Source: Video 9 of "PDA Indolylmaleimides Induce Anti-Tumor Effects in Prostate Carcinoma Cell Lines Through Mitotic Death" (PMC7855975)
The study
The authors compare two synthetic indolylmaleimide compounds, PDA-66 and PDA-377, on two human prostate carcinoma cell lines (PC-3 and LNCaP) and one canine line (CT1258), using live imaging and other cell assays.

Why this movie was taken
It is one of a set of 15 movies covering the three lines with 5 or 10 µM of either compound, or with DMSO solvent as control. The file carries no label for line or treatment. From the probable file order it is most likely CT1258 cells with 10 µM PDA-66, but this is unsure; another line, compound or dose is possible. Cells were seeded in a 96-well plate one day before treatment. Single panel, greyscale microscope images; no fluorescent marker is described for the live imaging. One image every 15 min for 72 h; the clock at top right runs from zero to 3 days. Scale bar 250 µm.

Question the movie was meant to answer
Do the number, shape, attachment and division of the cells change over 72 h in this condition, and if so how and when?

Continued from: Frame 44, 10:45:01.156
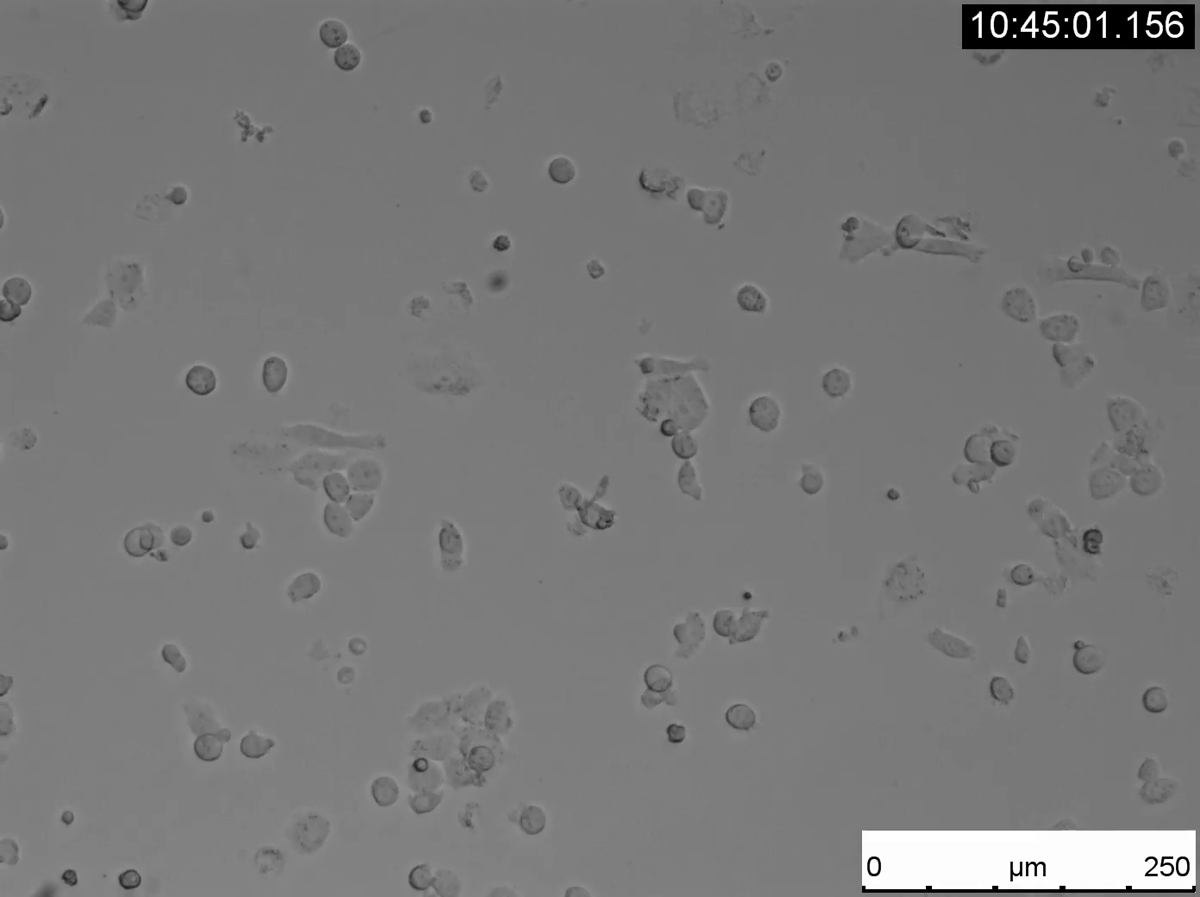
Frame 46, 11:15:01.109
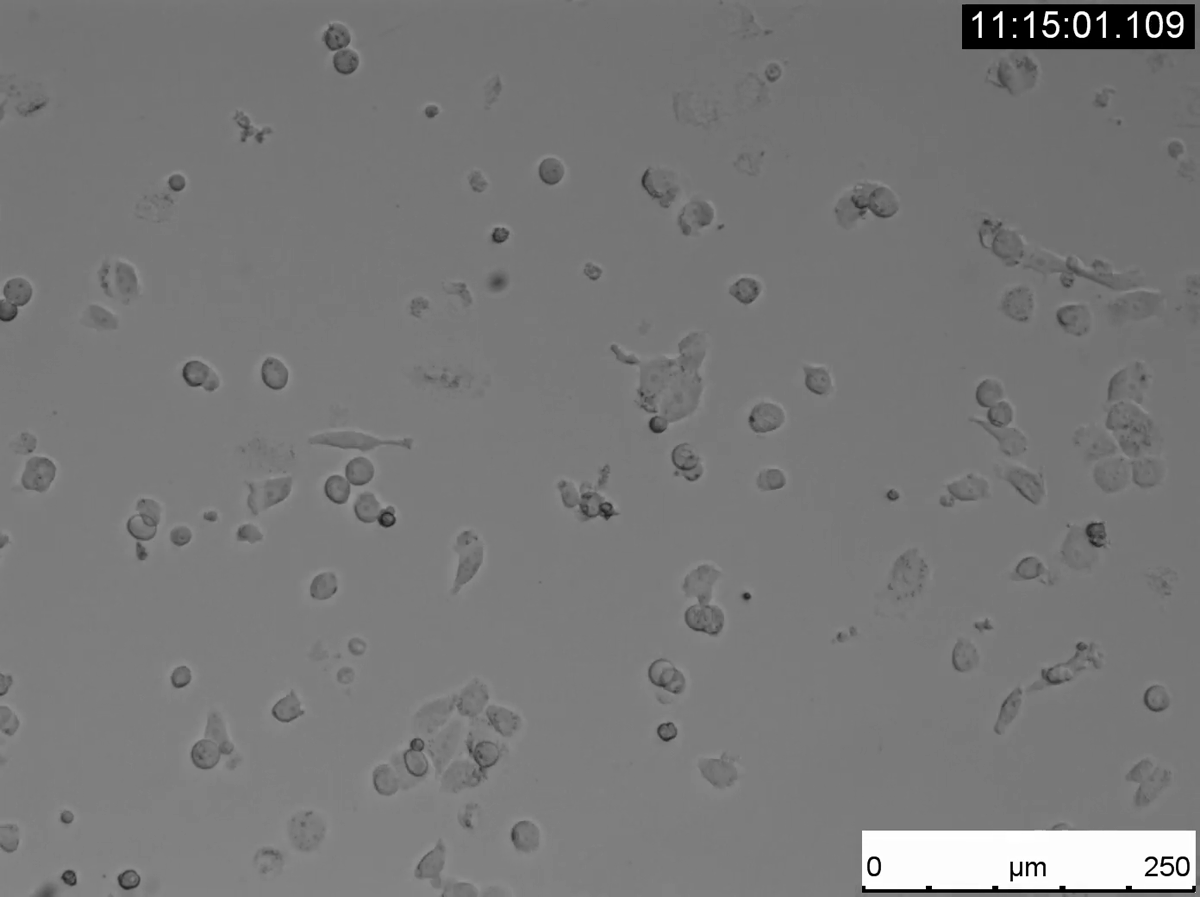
These cells keep swapping partners and shapes, now mixing dispersal with contraction, so weak contacts and active actomyosin still dominate. Right of centre, the clump that crawled together by 10:15 reopens: two round cells stay touching while neighbours flatten or pull out as tapered, tailed cells. At upper right, an elongated cell shortens into a compact body within 15 minutes and ends up beside another long cell.

Roundness reverses again without division. Low in the centre, a smooth sphere becomes angular by 11:00 and then spreads as one flat cell, so that rounding was either ordinary detachment or mitotic exit without splitting. The sphere near the top stays round, still compatible with arrest. One sphere left of centre gains a smaller lobe, which could be a bleb, an unequal division or an overlapping neighbour. The two-lobed body in the lower centre probably comes from two cells drawn together.

A small dark body beside the left cluster may be a condensing, dying cell, but its origin is unclear. No clear loss of cells follows.

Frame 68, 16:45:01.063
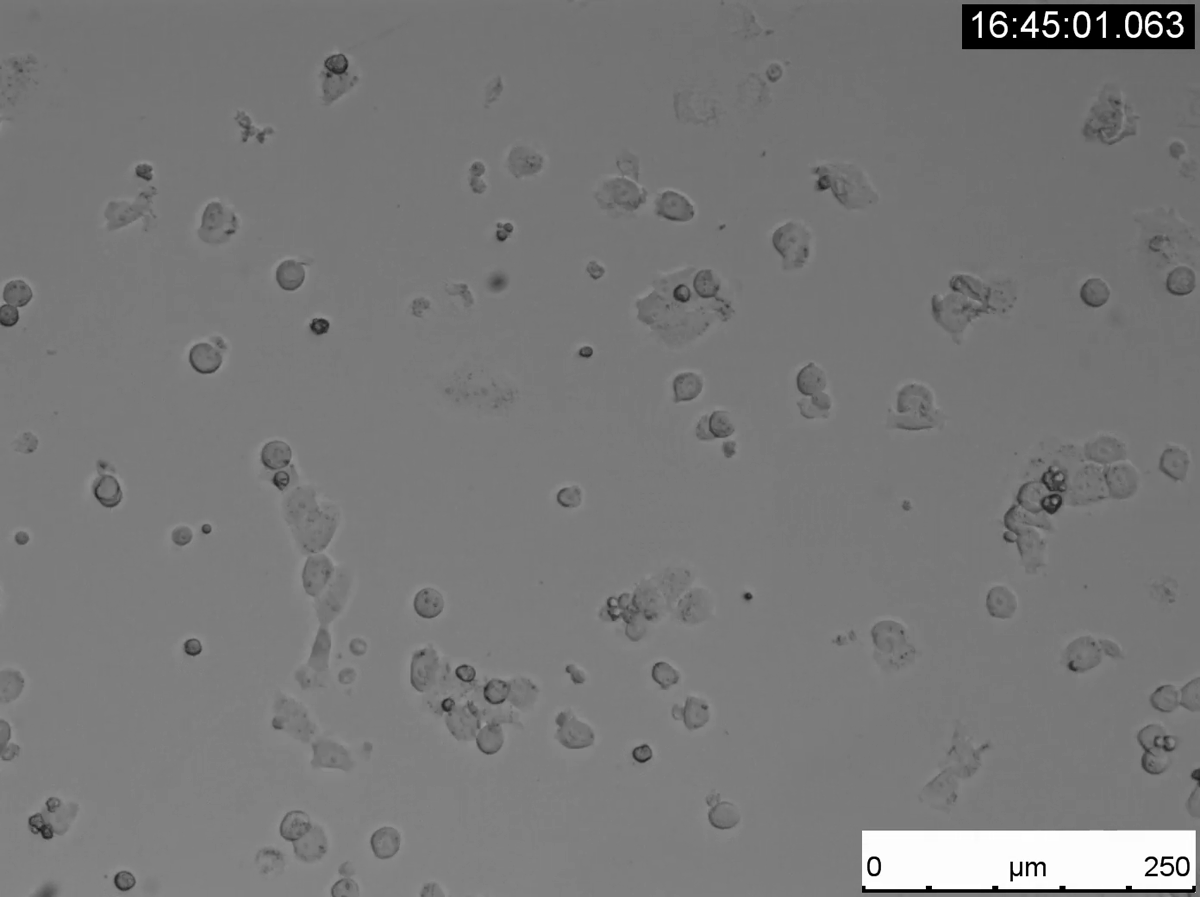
Long-rounded cells now leave rounding without daughters. The sphere near the top stays round from 10:15 to about 15:00, begins to spread at 15:15 and is one flat, granular cell by 16:00. The lower-right sphere, round since about 06:00, contorts into lobes at 11:30, then flattens by 12:30 as one cell with a dark body on it. Mitotic arrest followed by slippage fits both, and weak microtubule function would explain it, though a long non-mitotic rounding is possible. Above the lower island, a spindle cell rounds up between 12:15 and 13:00 and is still an undivided sphere nearly four hours later.

Death takes one of the touching pair at the top: at 11:30 it throws off knobbly fragments and shrinks to a dark body, and its partner, flat by 12:45, carries that body for the next four hours. Near the left cluster, another dark body travels with a motile cell and is then left alone and knobbly. Dark beads also gather in several clusters, but cell number shows no clear fall.

Interphase-like cells keep working adhesions and actin. Two draw out long, thin threads around 12:15 to 13:00, then lose them, and others crawl into a chain on the left, so it did not arise by division.

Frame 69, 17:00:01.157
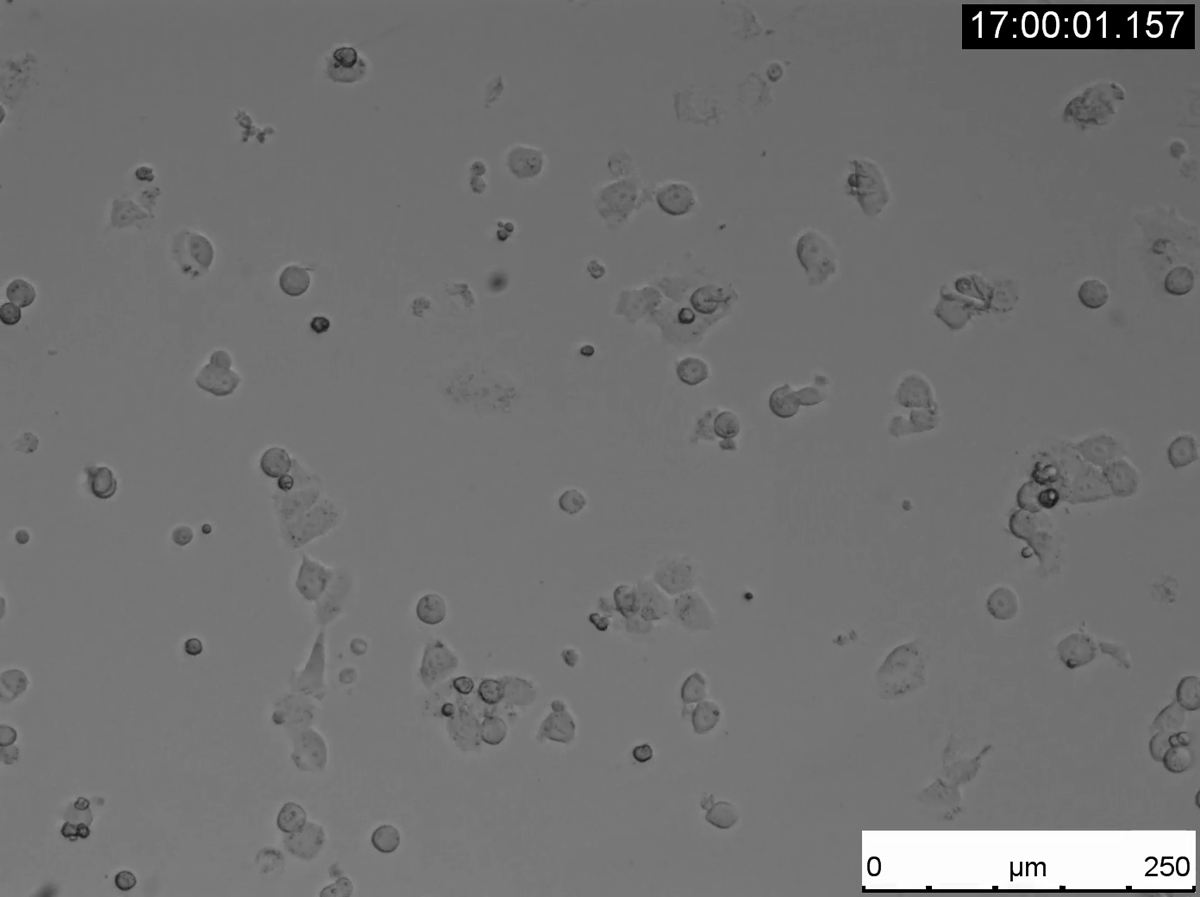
Most cells are still cycling between spreading and contraction, so actin protrusion and adhesion keep working seventeen hours in. Within 15 minutes, cells in and around the lower clusters become angular or triangular, and a rounded cell in the upper left half broadens into a flatter body beneath its small lobe. In the opposite direction, the triangular cell at the top pulls into a compact dome. In the close-up, the cell bearing a dark body shortens into a ridged form, probably by contractile folding.

No division is evident. The touching pair right of the lower central cluster apparently forms when a nearby oval cell crawls to its neighbour. The sphere above the lower island stays round, now for about four hours, which extends its possible mitotic arrest.

At lower left, dark beads shift together with a pale cell, so they may be apoptotic fragments stuck to or engulfed by a living neighbour. Beads in a cluster therefore need not mean its cells are dying, as my last note implied.

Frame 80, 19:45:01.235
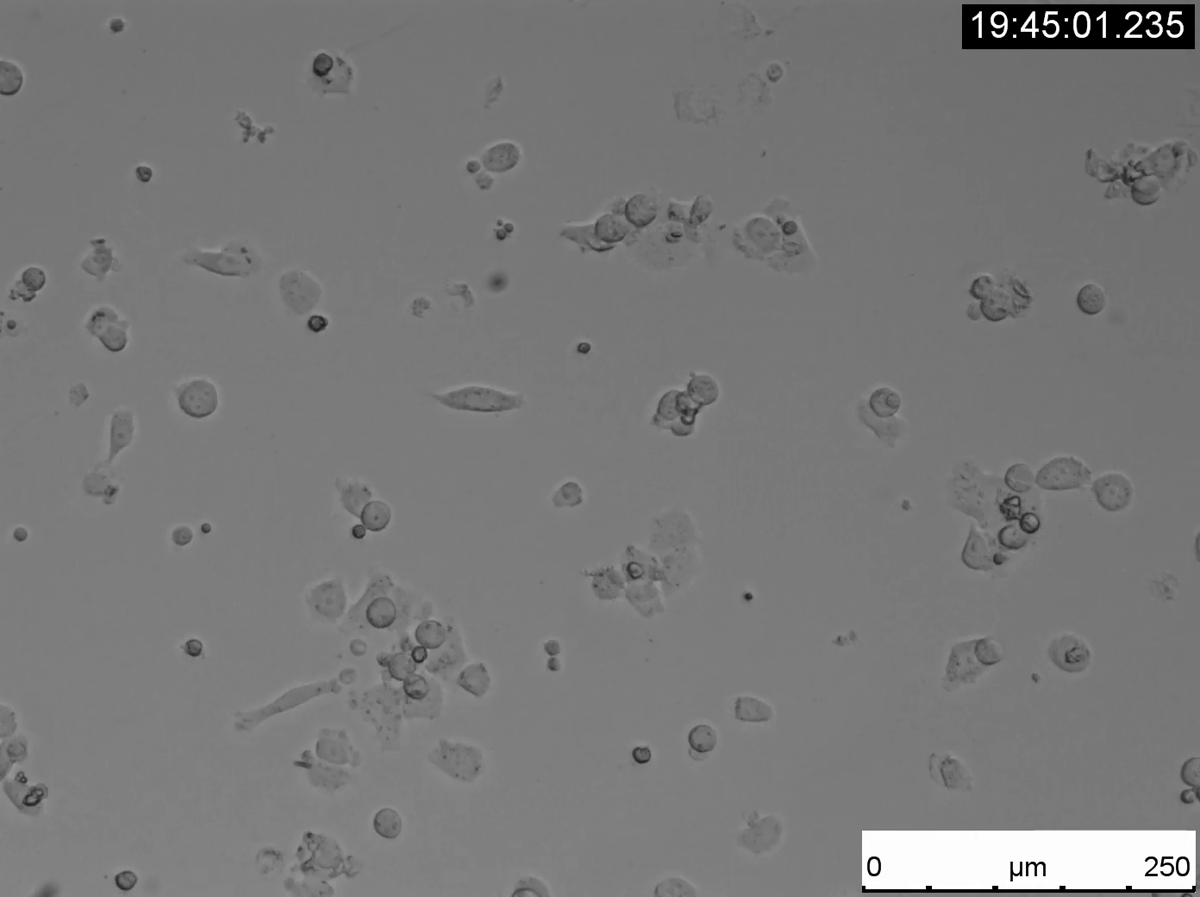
Several cells I would have doubted turn out to be alive and contractile. The faint granular patch left of centre keeps its shape until about 19:15, then by 19:45 a crisp, two-tailed spindle lies in its place; most likely one very flat cell gathered up its cytoplasm under actomyosin tension. Granular flatness therefore does not identify a corpse, which weakens my earlier reading of such patches as dead remnants.

Aggregation continues by crawling. In the close-up, three separate bodies converge into one tight clump, while the clump to their upper right compacts by 17:30 and stays closed.

Rounding still yields no visible daughters. The sphere above the lower island is undivided after nearly seven hours, supporting mitotic arrest; by 19:45 the island's crawling cells have reached it, and a second sphere has joined it from the left. Another, beside a fixed dark body left of centre, stays round until 18:45, contorts into lobes at 19:00, shrinks to a small core and is one flat cell by 19:45, the same exit seen in earlier spheres and consistent with slippage and failed cleavage. The small-lobed cell stretches into a spindle, then rounds up by 19:15, perhaps entering mitosis. No clear cell loss follows.

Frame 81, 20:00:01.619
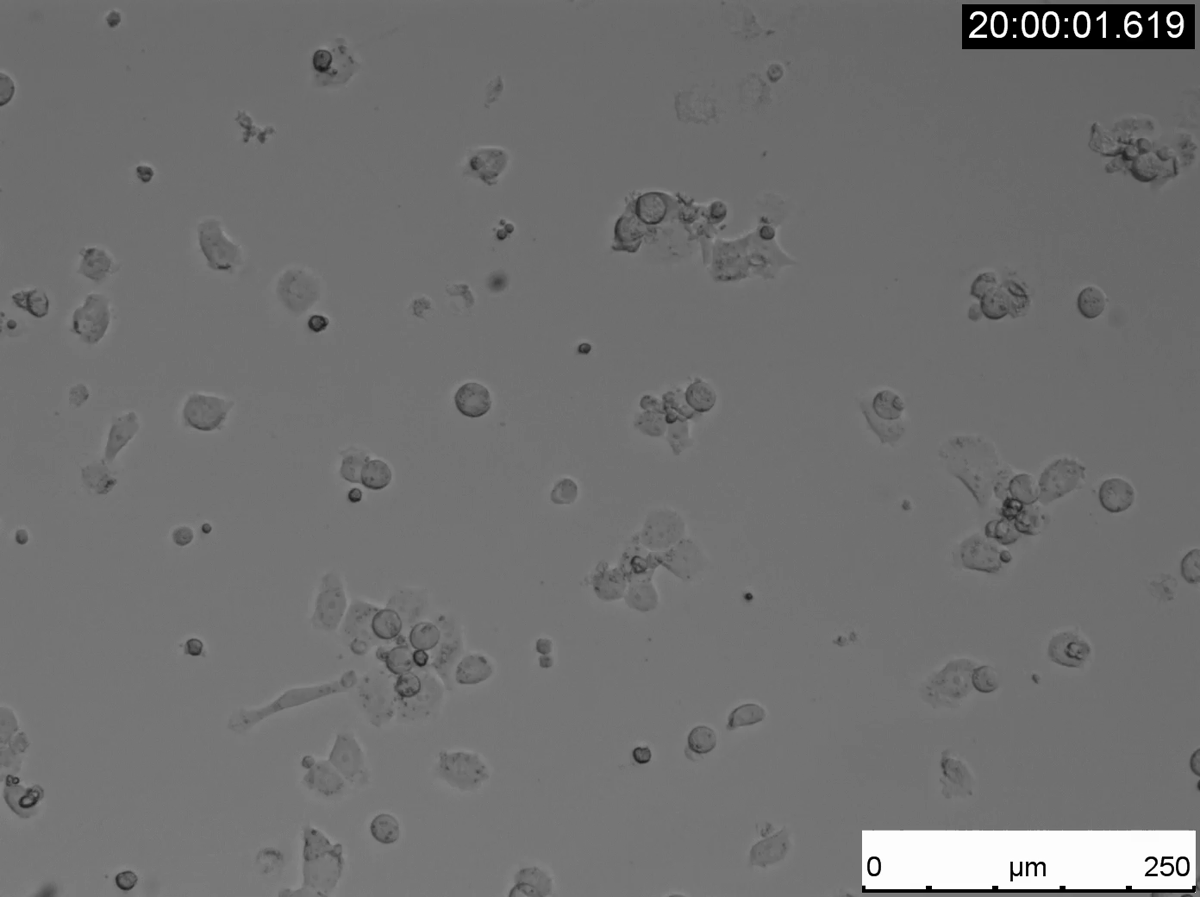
Contraction and spreading still run side by side, so these cells keep working actomyosin and adhesions at twenty hours. The two-tailed spindle left of centre draws in both ends and becomes a smooth sphere almost in place. It has released its adhesions under cortical tension, either entering mitosis or simply retracting. Meanwhile, the small-lobed cell at mid-left that I thought might be entering mitosis loses its round outline and becomes one angular body with no visible daughters, after less than an hour of rounding, so brief detachment fits it better.

In the close-up, the tight clump loosens as cells at its edge flatten outward, so its closure was temporary. In the loose island below it, a broad pale patch resolves into two flat cells, probably neighbours pulling apart. To the left, a flat cell, a sphere and a dark body move together by roughly a cell width, suggesting that the crawling cell carries loosely attached partners.

The sphere followed since 13:00, now at the upper edge of the lower island and touching another sphere, remains undivided, extending its possible arrest. No clear cell loss follows.

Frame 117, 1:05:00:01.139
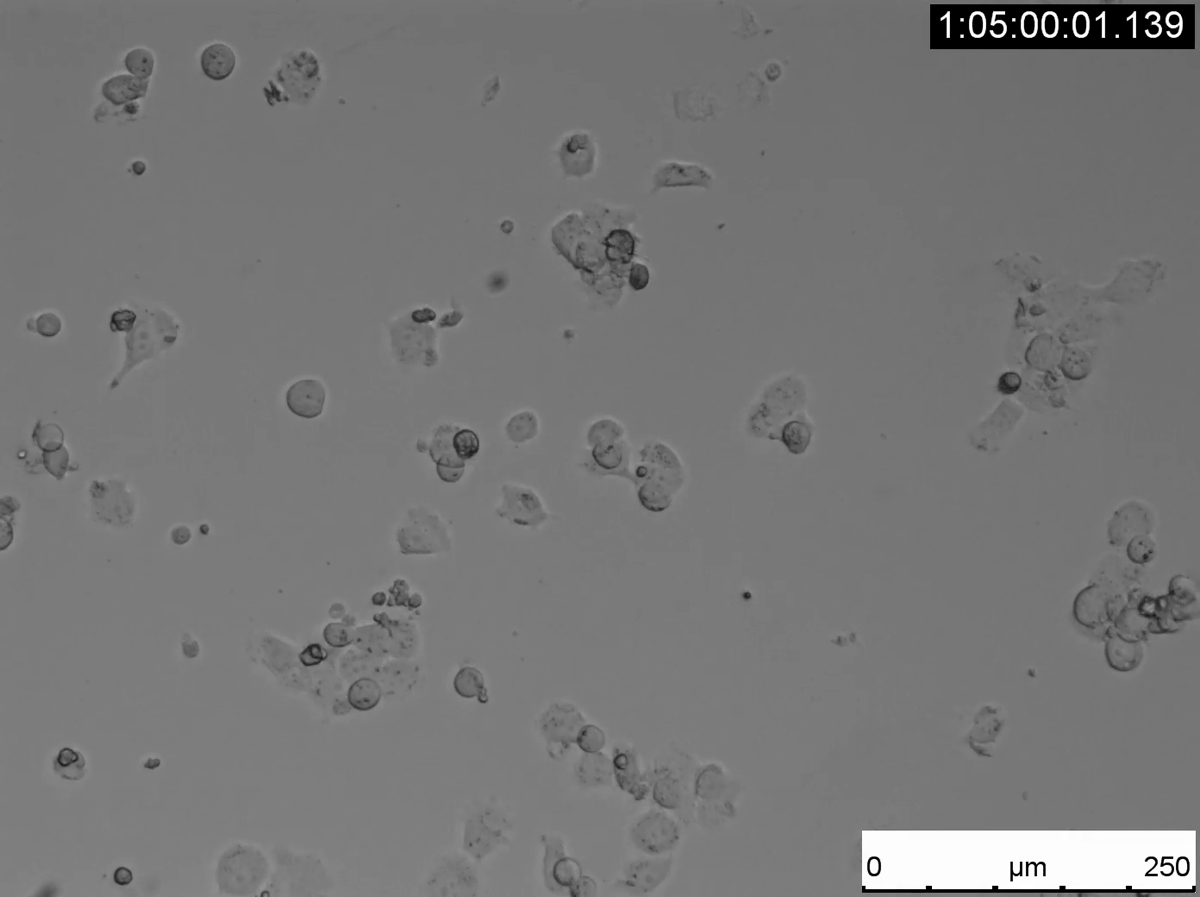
Prolonged rounding now ends in death for several cells. The sphere rounded since 13:00 has joined the upper edge of the lower island beside a second sphere; both stay smooth and undivided through 26:30, turn granular by 27:30 and are clustered beads by 28:30. About 14 hours of rounding before fragmentation fits mitotic arrest followed by apoptosis, though crowding hides which beads belong to which cell. The sphere left of centre that formed from the two-tailed spindle at 20:00 also stays single, turns lumpy around 26:30 and is a dark, knobbly body by 27:00, which a crawling neighbour then carries. To its left, a flat cell rounds up between 25:15 and 25:30 and is still an undivided sphere at 29:00, about 27 µm across against roughly 20 to 23 µm for spheres on the first day, a new candidate for arrest.

Survivors keep their adhesion and actin protrusion. At right, a rounded clump opens by 24:30 into a broad sheet that persists, and a nearby sphere flattens as one cell. Cell number shows no clear rise or fall, so growth appears stalled alongside scattered death.

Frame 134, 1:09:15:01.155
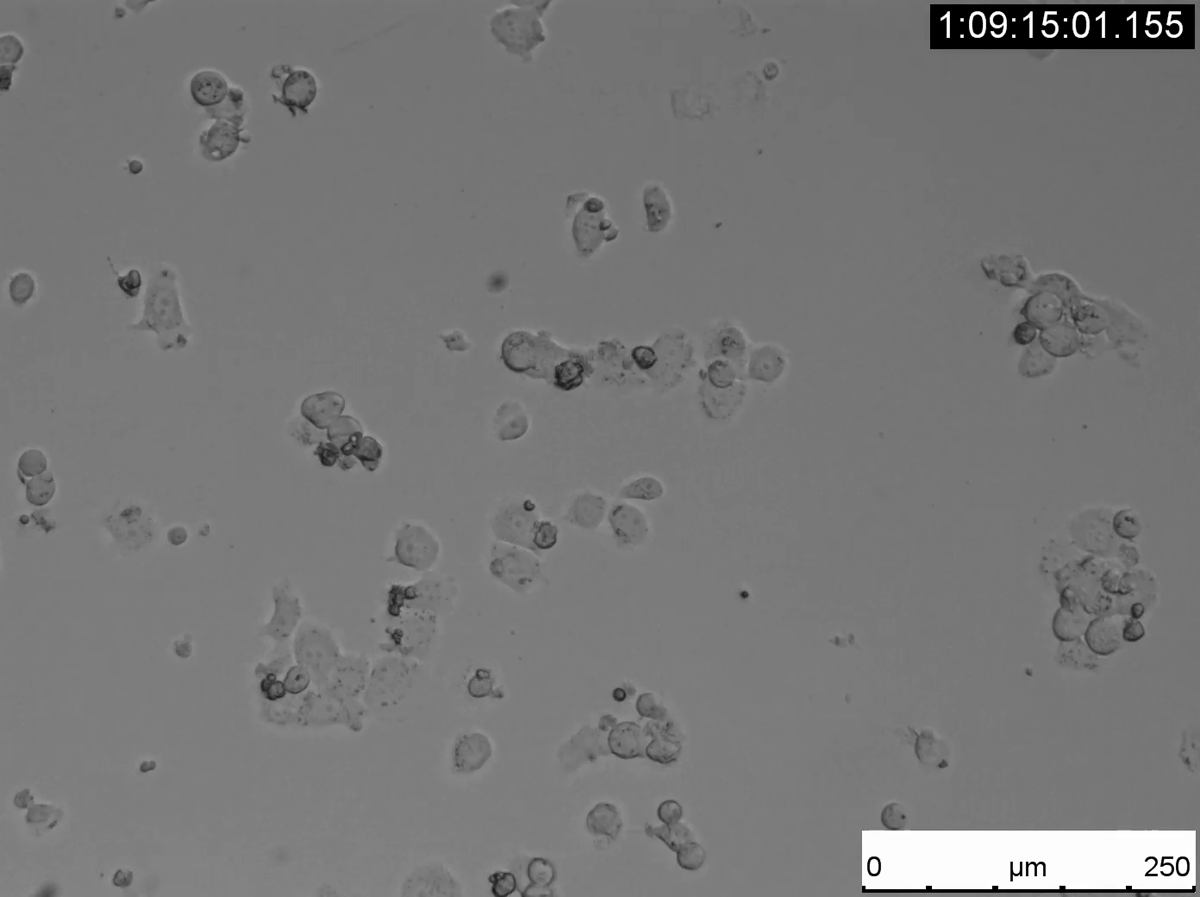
The cells are regrouping by crawling and contraction, with no clear division. The broad sheet at right, which I called persistent, pulls in from about 31:45 into a knot of round cells with a thin flat margin, while the rounded clump below it opens flatter cells at its edge. Adhesion is still being remodelled locally. In the close-up, the upper cluster stretches into a chain that meets cells on its right.

The arrest candidate left of centre stays single. By 30:15 a flat cell bearing a dark body and a clump with more dark bodies have crawled up to it, and that flat cell rounds up against it by 30:45. The two smooth round cells seen afterwards are therefore neighbours, not daughters. The upper-left sphere, rounded since 27:15, stays round for about six hours, possibly arrested; its partner arrives by migration.

Dark beads above the lower island stay put until a flat cell reaches them at about 31:45, then shift with the cells. They are probably apoptotic debris stuck to or engulfed by living neighbours, so death persists without evident collapse of the population.

